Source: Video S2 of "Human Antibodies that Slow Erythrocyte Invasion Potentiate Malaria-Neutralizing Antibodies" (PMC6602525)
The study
The authors isolated human monoclonal antibodies against PfRH5, a Plasmodium falciparum merozoite protein that binds basigin on red blood cells, from vaccinated volunteers. They tested what each antibody does to the parasite, alone and in combination.

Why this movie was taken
It belongs to a live-imaging set comparing antibodies. Synchronous cultures of P. falciparum clone 3D7 in human red blood cells were filmed at 37°C with a 63x objective, here probably with a control antibody against Ebolavirus (α-EBOV, 500 µg/mL). Late-stage schizonts that appeared ready to rupture were chosen for filming. Single panel, greyscale transmitted light, with no fluorescent marker. The printed clock runs from 0 to about 3 min (mm:ss); acquisition was 4 frames per second, but the file has 455 frames, about 0.4 s apart on average. Any arrows were added by the authors. No scale bar is visible in the first or last frame.

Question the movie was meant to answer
How do merozoites and red blood cells behave towards each other in the presence of this antibody, and over what time?

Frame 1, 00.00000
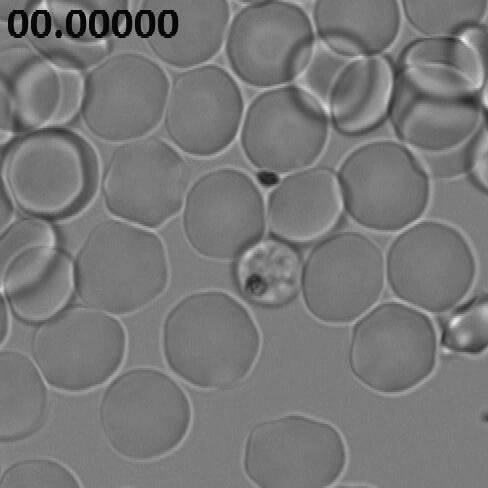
A late Plasmodium falciparum schizont is still sealed inside its host red cell, its daughter merozoites packed around spent haemozoin, the crystallised haem left from digesting haemoglobin. The cell looks granular and rounded, narrower than its neighbours, with one dark pigment clump off-centre; individual merozoites cannot be counted. Such compact rounding fits a parasite close to egress, though a single frame cannot show that the programme has started.

In other work, parasite kinase signalling (PKG) and proteases break the vacuole membrane and then the red cell membrane, scattering merozoites that stay invasive for only minutes. A merozoite attaches, deforms the red cell, and turns its apical end inward. PfRH5 then binds basigin, a step needed before the AMA1–RON2 junction forms and the parasite drives itself in within tens of seconds. The invaded cell often crenates afterwards and then recovers.

The potential hosts here are smooth-edged, uncrenated red cells, several touching or nearly touching the schizont, so released merozoites would have targets at once. If the antibody is α-EBOV, it should leave this sequence intact and give the baseline timing; if it is R5.016, contact and deformation might occur without entry. The dark body between nearby red cells is possibly pigment from an earlier rupture.

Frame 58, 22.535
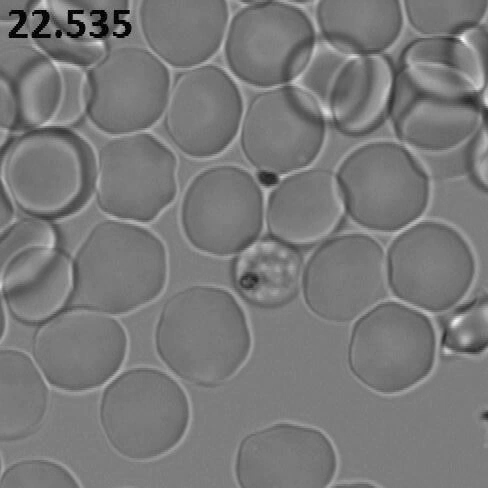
The schizont has not ruptured: for more than 22 seconds its boundary stays continuous and no free merozoites appear beside it. Its contents, however, are not static. The granular pattern keeps rearranging and now looks more finely and evenly mottled, while the haemozoin clump shifts slightly toward the cell edge and changes from compact to ring-like, as if the crystals are turning. In other work, vacuole breakdown shortly before egress frees merozoites to move inside the still-intact red cell membrane. That may be starting here, but ordinary crystal motion or a small change in focus could produce the same look, and no swelling clearly beyond frame-to-frame variation confirms it.

The uninfected red cells jostle and their edges undulate, most noticeably in the polygonal cell nearby, with no parasite visible against it. This probably reflects ordinary membrane flexibility and gives a baseline against which merozoite-driven deformation can be judged. With no merozoites released, the antibody's effect on invasion remains untested.

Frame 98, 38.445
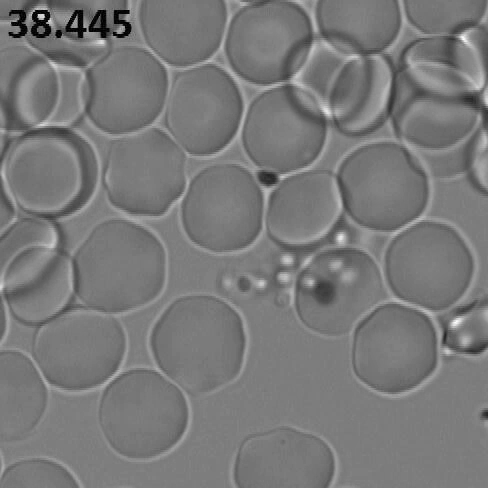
The schizont has undergone egress, about 36 s into the film. Its boundary was still continuous at 35.7 s. By about 36.1 s merozoites were breaking out toward the neighbouring red cells, and by about 36.9 s most of the contents, haemozoin included, had been driven out, so rupture and the main burst took roughly a second. In other work, proteases weaken the red cell's membrane skeleton, then internal pressure and outward curling of the torn membrane expel the parasites. That probably happened here: a faint, emptied outline, probably the host membrane, stays at the burst site with a few merozoites until about 37.7 s and then fades.

About ten bright merozoites are visible, some probably missed out of focus. Most lie toward or over the adjacent red cell. The blurred dark body over that cell is probably the expelled haemozoin, carried about one red-cell width. Overlap does not show entry: parasites could lie above or below the cell, whose outline stays smooth and uncrenated.

The pigment's earlier ring-like look reverted to compact before rupture, so it was not a reliable sign of egress. Egress proceeded with antibody present; its effect on invasion can be judged from now on.

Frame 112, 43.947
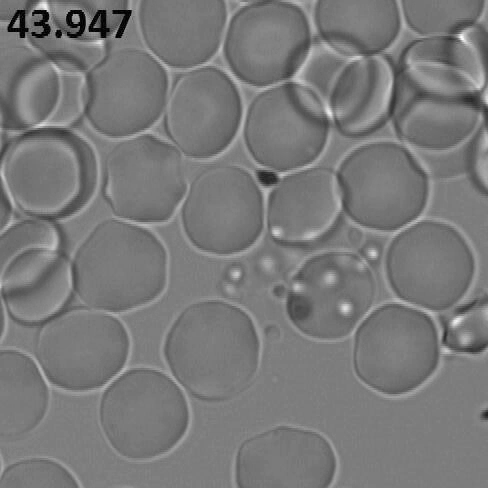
The released merozoites are moving from dispersal into contact with potential host cells, the start of the window in which invasion can succeed. Two bright parasites appear at the near margin of the smaller red cell at about 42.8 s and are still there at 43.9 s. This fits early attachment, probably through weak, reversible surface interactions, but about a second of contact could also be chance lodging. Several others lie over the red cell beside the burst site and change position across it, so most are probably not yet firmly held. The rest jiggle in the medium, some fading as they leave focus.

The haemozoin moves from over that red cell's interior to its edge, supporting the view that it lies above or below the cell rather than inside it.

Neither contacted cell shows a deep indentation, clear entry or crenation. About seven to eight seconds after egress, the antibody allows close contact, but its effect on invasion is undecided.

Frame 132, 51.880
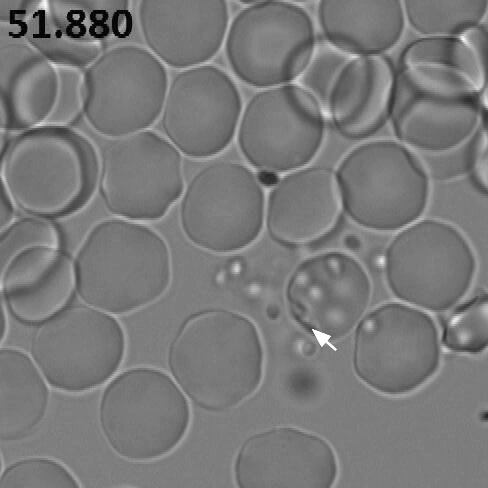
The red cell beside the burst site is now being deformed, about 15 to 16 seconds after egress. Its lower margin was still smooth at 50.7 s. From about 51.1 s its membrane is creased into dark, irregular folds there, where the authors' arrow points, and the creasing continues through 51.9 s. Two dark merozoites had been touching this margin for several seconds, and only one is still distinct outside once the folds appear, so the other is probably pulling the membrane around itself. In other work, parasite actomyosin and the EBA/Rh adhesins drive this step, and blocking PfRH5 or basigin leaves deformation about as strong as normal (PMC4344246). It would therefore be expected with either antibody. The folds are larger than the undulation of uninfected neighbours, but no parasite is clearly entering.

Several merozoites still shift over this cell, and others now touch the cells next to it. The pair at the smaller red cell had left by about 49.1 s, so that contact was transient. The haemozoin has drifted free into the medium, confirming it lay outside the cell.

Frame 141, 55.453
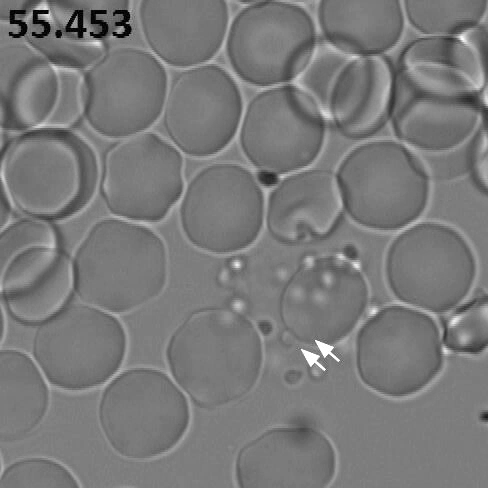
Merozoites are now deforming a second red cell, while the first has relaxed. The folds on the cell beside the burst site last from about 51.1 to 54.7 s, roughly 3.6 seconds. By 55.5 s that margin is almost smooth again, as the membrane skeleton probably recoils elastically, and a small rounded body, probably the merozoite that caused the folds, is at the rim. The doubled arrow is probably one marker caught moving to follow this merozoite, which is still outside the cell. In other work, deformation often subsides before entry, so relaxation could mean progress toward junction formation or simply release.

The smaller red cell stays smooth until 54.7 s, then within 0.8 s its lower margin buckles deeply inward around dark creases. A bright parasite had touched this edge near 53.1 s, so an attached merozoite probably pulls the membrane inward, though which one is unclear.

Other merozoites gather along the first cell's upper edge, which looks slightly scalloped. Strong deformation is intact with antibody present; PfRH5-dependent entry remains undecided.

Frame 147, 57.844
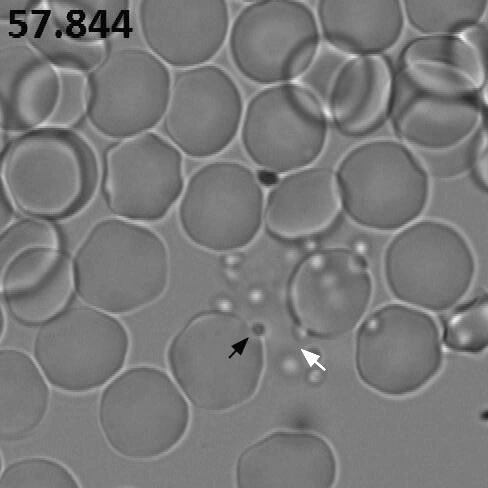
One merozoite now holds its place on the red cell beside the burst site, while the smaller red cell has sprung back. The merozoite at the white arrow is seated in a small notch at the lower margin by about 55.9 s and is still there at 57.8 s, with the membrane darkened on either side. This is probably firmer adhesion and local wrapping, perhaps re-forming after the earlier relaxation, though partial tilting of the cell could also darken that edge. The parasite remains visible at the rim, so entry has not been shown.

The smaller cell's deep buckle shrinks within 0.4 s and has smoothed out by about 57 s, so that deformation was brief and probably ended in loosened contact rather than invasion. A merozoite beside the lower neighbouring cell shifts over its interior in under a second, faster than entry normally takes, so it likely lies above or below.

The black arrow marks a dark round body reaching the larger red cell's edge, possibly another merozoite at a different depth. That cell shows no clear deformation.

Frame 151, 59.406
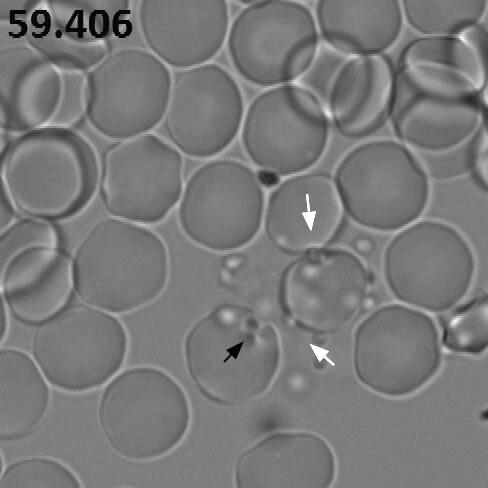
A merozoite is now strongly deforming the larger red cell, the third host cell to respond, about 21 to 24 seconds after egress. The dark body at the black arrow crosses this cell's rim by 58.2 s, lies just inside the outline at 58.6 s, and by 59.0 to 59.4 s sits in a deepening cleft where the margin folds inward. The whole cell also shifts toward the parasite side, as though tugged, though drift could contribute. This supports the earlier guess that the body is a merozoite: a free one nearby likewise turns from bright to dark within 0.4 s, so its tone reflects focal depth. The cleft is probably membrane wrapping; it does not establish entry.

The merozoite at the lower white arrow keeps its place for over 3 seconds. At the new arrow, another lies between the smaller red cell and its neighbour. The smaller cell spreads toward it and dark creases appear at the contact by 59.4 s, perhaps because the parasite bridges both membranes, although tilting could also widen the cell.

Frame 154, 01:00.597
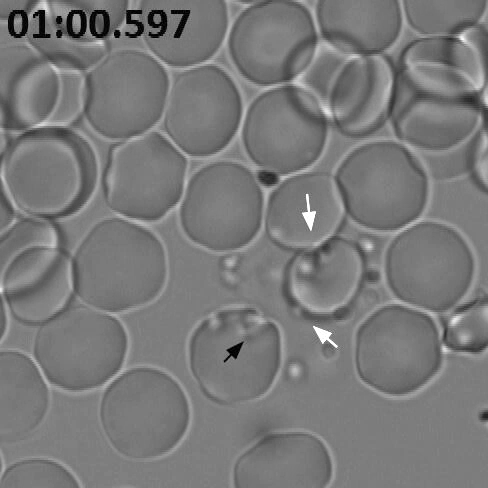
The red cell beside the burst site, which carries the merozoite at the lower white arrow, is now being deformed along much of its edge, about 22 to 25 seconds after egress. Dark creases where it meets its neighbour, at the upper white arrow, spread along the margin and deepen by 59.8 s. The cell then looks smaller and shifts toward that contact, with a thick dark rim on its opposite side. Several merozoites are probably pulling and wrapping membrane at once, although cupping or tilting could also narrow the profile. Another dark merozoite reaches its lower edge at 59.8 s and stays.

In the larger red cell, the cleft at the black arrow opens out by 60.2 s, and by 60.6 s the nearby margin is flattened and puckered between bright bodies. The dark merozoite can no longer be followed with confidence: it may have shifted, changed focus or begun entry. Neither cell shows definite entry or the spiky outline of crenation.

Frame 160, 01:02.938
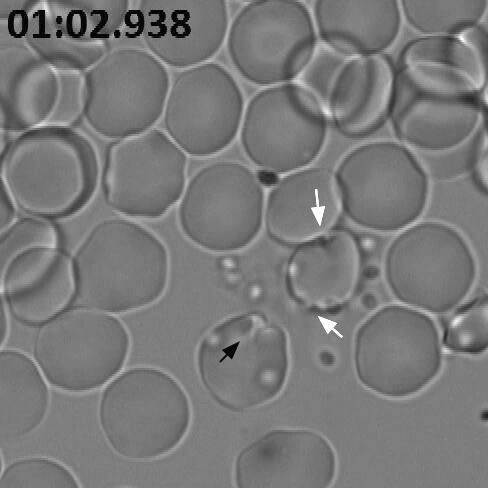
A merozoite is now drawing the larger red cell's membrane into a deep, narrow fold, about 25 to 27 seconds after egress. The puckered margin at the black arrow sharpens by 01:01.8 into a crease running well into the cell's outline, with a bright body at its mouth. The cell narrows and rises to a peak there, and the crease persists through 01:02.9. This strengthens the case for wrapping by a firmly attached parasite, but the body stays at the rim, so entry is not shown. A second merozoite touches this cell's side at about 01:01.0 and lies within its outline by 01:01.8. That shift takes under a second and leaves no dent, so it probably sits above or below.

The cell beside the burst site keeps a dark notch at the upper arrow, while its lower rim changes from a thick band to a beaded edge. Partial recoil with several merozoites still attached is likeliest; early crenation is possible, but no spikes are clear.

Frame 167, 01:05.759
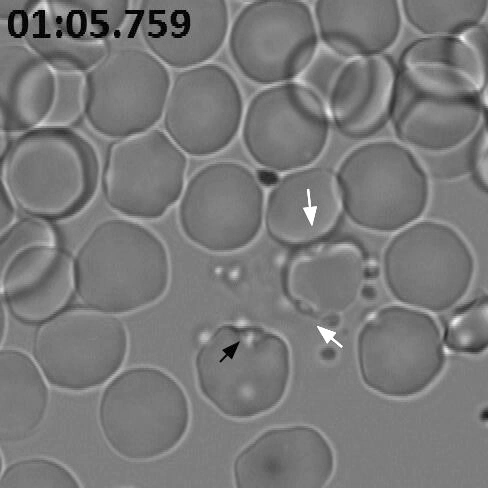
The host cells' membranes are relaxing in some places and being pulled out in others as merozoites keep working at their surfaces, about 27 to 30 seconds after egress. In the larger red cell, the deep crease opens by 01:04.2 and the cell broadens again. A small notch persists at the black arrow, holding a bright body and, from 01:04.9, a dark one, while two more merozoites sit along the rim. This is probably partial recoil around a firmly attached parasite; early entry is possible, but no merozoite has clearly passed inside.

The cell beside the burst site loses its upper dark notch and becomes broader and heart-shaped. At 01:05.3 its lower edge tapers toward a dark body, probably a merozoite drawing membrane outward through a firm attachment, though tilting could contribute. Dark and bright merozoites still cluster along its side, and one shifts from there to the lower neighbouring cell's edge by 01:05.8, so some parasites still move between potential hosts.

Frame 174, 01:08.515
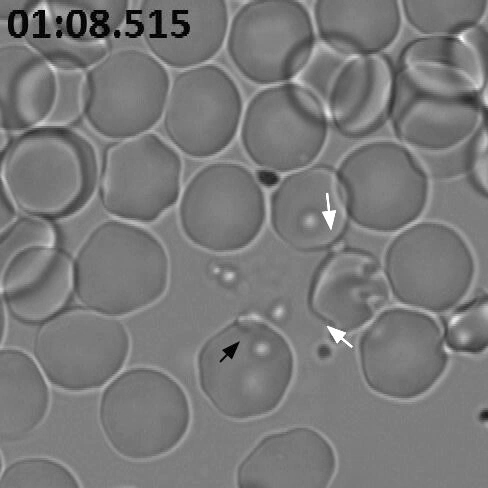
Two or more merozoites are now folding the red cell beside the burst site deeply inward, about 30 to 33 seconds after egress. Dark bodies on its far side, marked by the new white arrow, sit outside the rim until about 01:06.5. By 01:07.3 they occupy notches, and by 01:08.5 dark folds run from there well into the cell, which narrows and shifts toward that side. Several parasites are probably wrapping membrane at once, although tilting may exaggerate the folds; simultaneous entry is possible, but no sealed intracellular parasite is visible. At the upper arrow, a small body stays between this cell and the smaller one as their broad contact shrinks, probably a merozoite bridging both.

In the larger red cell, the notch becomes shallower as a round bright body appears just inside the outline by 01:07.3 and stays there. This is the best candidate for entry so far, but a merozoite sliding over the surface would look alike: another drifts across the smaller cell without denting it.

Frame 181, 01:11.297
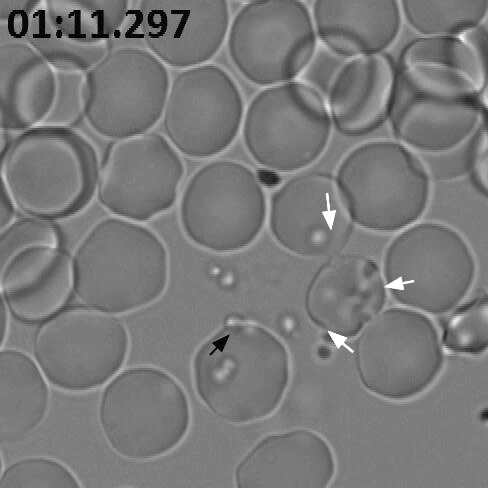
The red cell beside the burst site is recoiling from its deep folding, about 33 to 36 seconds after egress, while merozoites keep working at its far side. The long folds shorten and break into separate dark patches by 01:10.5, the thick rim thins and the cell rounds up. A dark body persists just within the upper far edge, beyond the side white arrow, and others sit lower down. These could be merozoites in wrapped pockets or starting entry, but residual membrane creases would look similar, and no spiky crenation has appeared. The small body bridging to the smaller red cell is no longer distinct after about 01:09.3.

In the larger red cell, the bright body I called the best entry candidate glides across the interior and meets a second one by 01:10.5. Such rapid, dent-free travel makes a merozoite above or below the cell more likely, so that case weakens. Bright merozoites still hold at its rim beside the black arrow, where the membrane is only slightly flattened.

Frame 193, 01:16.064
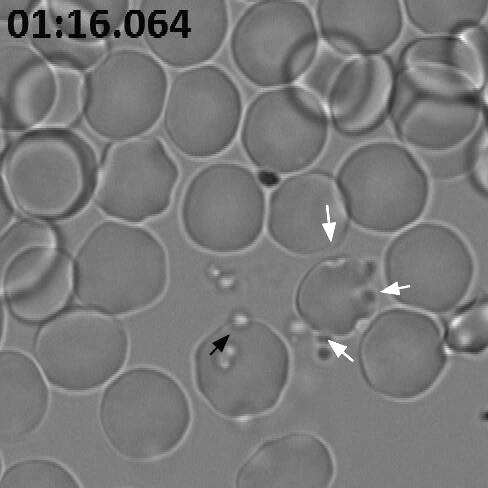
The red cell beside the burst site continues to recoil, about 38 to 40 seconds after egress, while merozoites stay attached around its edge. Its interior folds clear by 01:14.5, leaving two distinct round dark bodies at the far margin, one near the side arrow, each in a scalloped notch. Because the notches persist as the rest of the membrane smooths, these merozoites are probably firmly held and locally wrapped. Early entry is possible, but neither body is clearly enclosed, which weakens the possibility that the upper one was already entering. A previously free merozoite reaches the lower edge by 01:13.7 and remains there, without causing broad deformation so far. No spiky crenation is visible.

On the larger red cell, the merozoite at the black arrow still sits on the outer rim. Others glide within its outline, and one reaches the opposite margin, without leaving dents, supporting movement above or below the cell. Another crosses the smaller cell and fades from focus. Close contact continues; invasion is still unproven.

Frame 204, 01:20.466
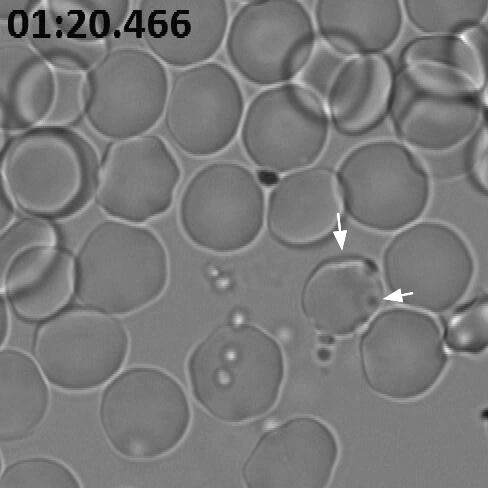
One merozoite on the far side of the red cell beside the burst site may now be entering, about 42 to 45 seconds after egress. The dark body at the side arrow occupied a notch, but by 01:18.5 it lies just inside a largely smooth outline and stays near the rim through 01:20.5. Entry behind a sealing membrane would look like this, but so would a parasite on the upper or lower surface after the notch relaxed. This cell first tilts or is pulled again, with a thick dark edge peaking near 01:17.7, then rounds up within about a second. A dark patch persists at its upper far corner, and the upper rim stays beaded without clear spikes of crenation.

Two dark bodies remain outside its lower rim, apparently adhering without denting it. On the larger cell, one merozoite stays on the outer rim while two within the outline separate and shift, still suggesting surface movement. Another leaves its lower margin toward the neighbouring cell, so some contacts remain reversible.

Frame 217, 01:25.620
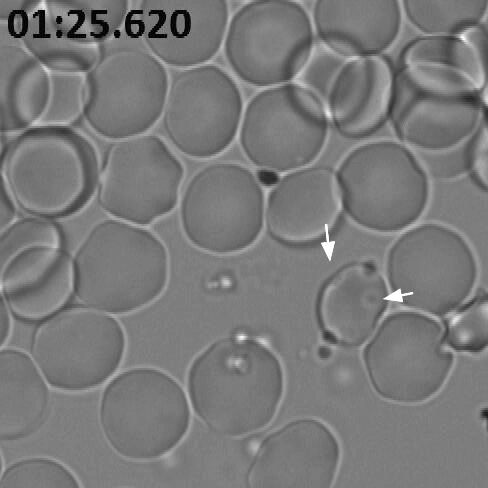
The merozoite at the side arrow has probably entered the red cell beside the burst site, about 47 to 50 seconds after egress. Between 01:20.5 and 01:23.3 it moves farther inside the outline and changes from a dark spot to a faint ring, then holds its place while the membrane outside it stays smooth. This strengthens the case for entry, perhaps into a forming vacuole, but a parasite stuck to the upper or lower surface could look similar.

Its host narrows and gains a thick edge on the opposite side, relaxing briefly at 01:24.8, so tilting is likelier than steady shrinkage; slight beading is not clear crenation. The patch at the upper far corner resolves into a round body protruding at the rim, so it is probably a merozoite still outside. The lower rim tapers toward another attached merozoite.

On the larger cell, two merozoites circle each other and converge without denting it, so surface movement remains likelier there.

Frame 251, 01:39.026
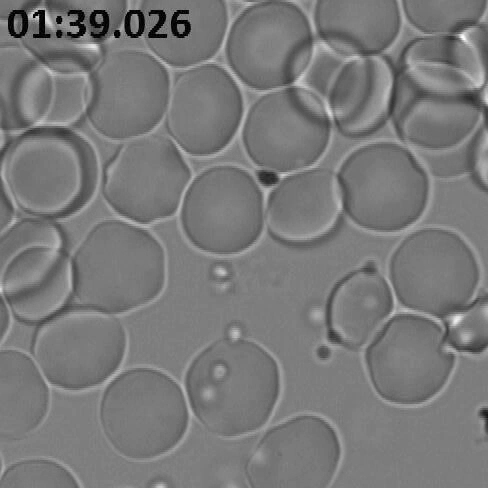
The probable invader is staying put inside the red cell beside the burst site, about 50 to 63 seconds after egress. The faint ring becomes a bright spot by 01:30.0, a change that probably reflects focal depth, and then keeps nearly the same place in the cell while the membrane outside it stays smooth. Merozoites over the larger red cell meanwhile separate, regroup and slide freely. This contrast favours entry, though firm attachment to the upper or lower surface would also hold a parasite still.

The host stays elongated with a thick edge, and its outline now encloses about a quarter less area than before egress, while the larger cell keeps its size. Its beaded upper rim smooths by 01:39.0, so post-invasion crenation has not clearly begun. The merozoites at its upper and lower corners remain stuck outside, with the membrane tapering toward them, probably adhering without entering.

On the larger cell, the long-held rim merozoite now sits just outside a slightly peaked margin, probably with loosened contact or a short membrane tether. No cell has been strongly folded for more than ten seconds, which may be a pause or a decline.

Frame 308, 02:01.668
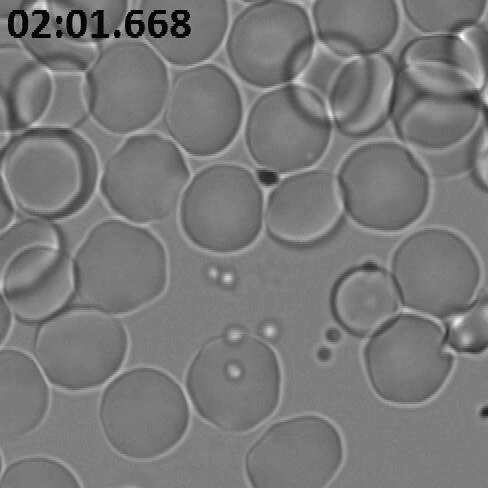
The red cell beside the burst site is rounding up, and a merozoite pair has briefly folded the larger cell again, about 63 to 85 seconds after egress. The burst-site cell loses its tapered lower corner between 01:43.0 and 01:50.2 as the attached merozoite comes away, and changes from oval to nearly circular by about 01:54. Elastic recoil after that release probably contributes, but the cell does not regain its size: its outline stays about a quarter smaller than before egress. In other work, an invaded cell typically becomes spherical and spiky (PMC10529537), starting on average 31 to 38 seconds after internalisation (PMC4344246). Rounding about half a minute after the probable entry fits that, but there are no spikes, and cupping or a fixed tilt is possible. The probable invader's faint spot remains near its centre.

On the larger cell, dark creases run at about 01:53 to 01:55 from the long-held rim merozoite's site to a body within the outline. By about 01:56 they are gone, the rim merozoite is visible outside again and the inner body remains. Creases reaching that body suggest it grips the upper or lower membrane, so entry is unproven.

A free merozoite near the burst-site cell apparently crosses the medium to the larger cell's edge by 02:01.7, so reversible contact continues.

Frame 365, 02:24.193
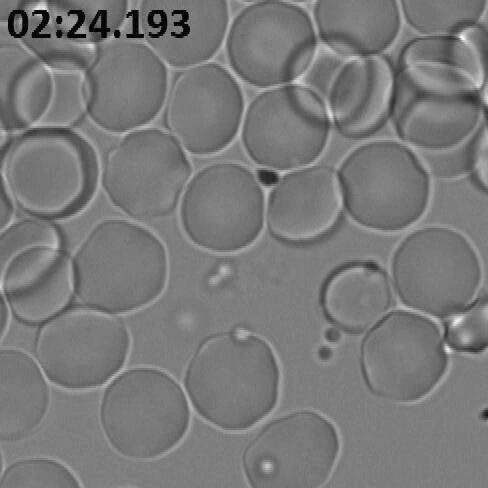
A merozoite has left the larger red cell for its lower neighbour, showing that it was on or beside the membrane rather than inside, about 85 to 107 seconds after egress. This is the inner body from the recent creasing, which I had left unproven for entry. It glides to that cell's lower margin by 02:13.2. A blurred body, almost certainly the same parasite, lies over the neighbour by 02:16.7 and crosses it, sharpening by 02:24.2, without denting it. Its grip was therefore reversible; flow or diffusion may be carrying it as adhesion weakens.

The merozoite near the larger cell's edge also leaves, probably becoming the one that drifts through the medium and fades from focus. Only the long-held rim merozoite stays, in a shallow notch and still outside.

The cell beside the burst site remains small, round and thick-rimmed without spikes. Its faint inner ring keeps roughly its place as the cell shifts, compatible with an internal parasite but not proof.

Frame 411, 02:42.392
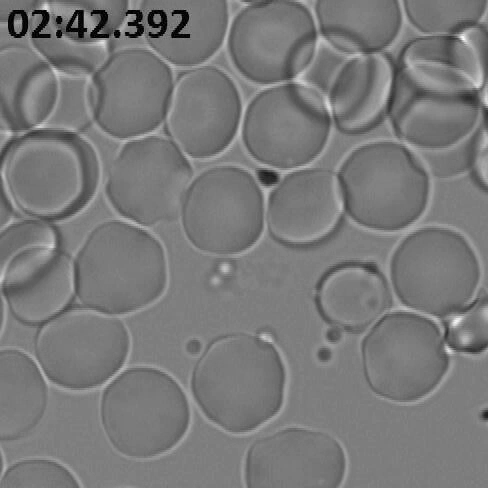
The merozoites are quiet in this interval: about 107 to 125 seconds after egress, they still touch red cells, but none visibly provokes strong deformation. The merozoite over the lower neighbouring cell crosses to its far rim by 02:33.3, moves back within the outline, then is lost near the edge of view by 02:42.4. It leaves no dent, which fits sliding or drifting over the surface with a weak grip. A free one settles beside the larger cell's edge without indenting it. That cell's long-held merozoite shifts along the rim, probably by cell rotation or slipping attachment, and remains outside.

The cell beside the burst site stays small, round and thick-rimmed. Its inner ring lies nearer the side facing its neighbours and from about 02:30 contains a dark spot, probably the same body at a new focal depth as the cell turns; this is compatible with a young intracellular parasite. Small beads appear on the free edge from about 02:27 and later along the lower rim. They could be mild crenation or adhering particles, but no spikes form more than a minute after probable entry, so crenation does not confirm invasion. Two dark merozoites stay by its lower rim, one touching it and the other just beyond.

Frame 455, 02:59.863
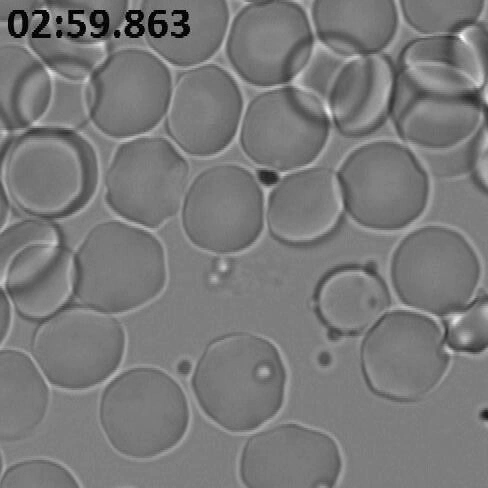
The long-held merozoite on the larger red cell has folded its host again, about 131 seconds after egress. Between about 02:47.6 and 02:48.4 the membrane buckles darkly around it, then recoils by about 02:49.2, so the fold lasts under two seconds. The parasite is out of sight at 02:54.0, back at the rim by 02:57.1 and within the outline by 02:59.9. Late entry is possible, but reappearance at the rim makes sliding or cell rotation likelier. The merozoite last seen over the lower neighbouring cell probably reappears near its far edge, causing no strong dent.

The cell beside the burst site stays small, round and knobbed by attached bodies. Its dark inner spot keeps its place, still compatible with a parasite inside, but there are no clear spikes. Scalloping in a polygonal cell without a visible parasite warns against reading edge irregularity as invasion.

By the film's end, egress, attachment and repeated deformation have occurred with antibody present, yet only one entry is probable. In other work, blocking PfRH5 or basigin spares deformation but strongly reduces entry and echinocytosis (PMC4344246), so a probable entry leans toward α-EBOV without settling which antibody was used.

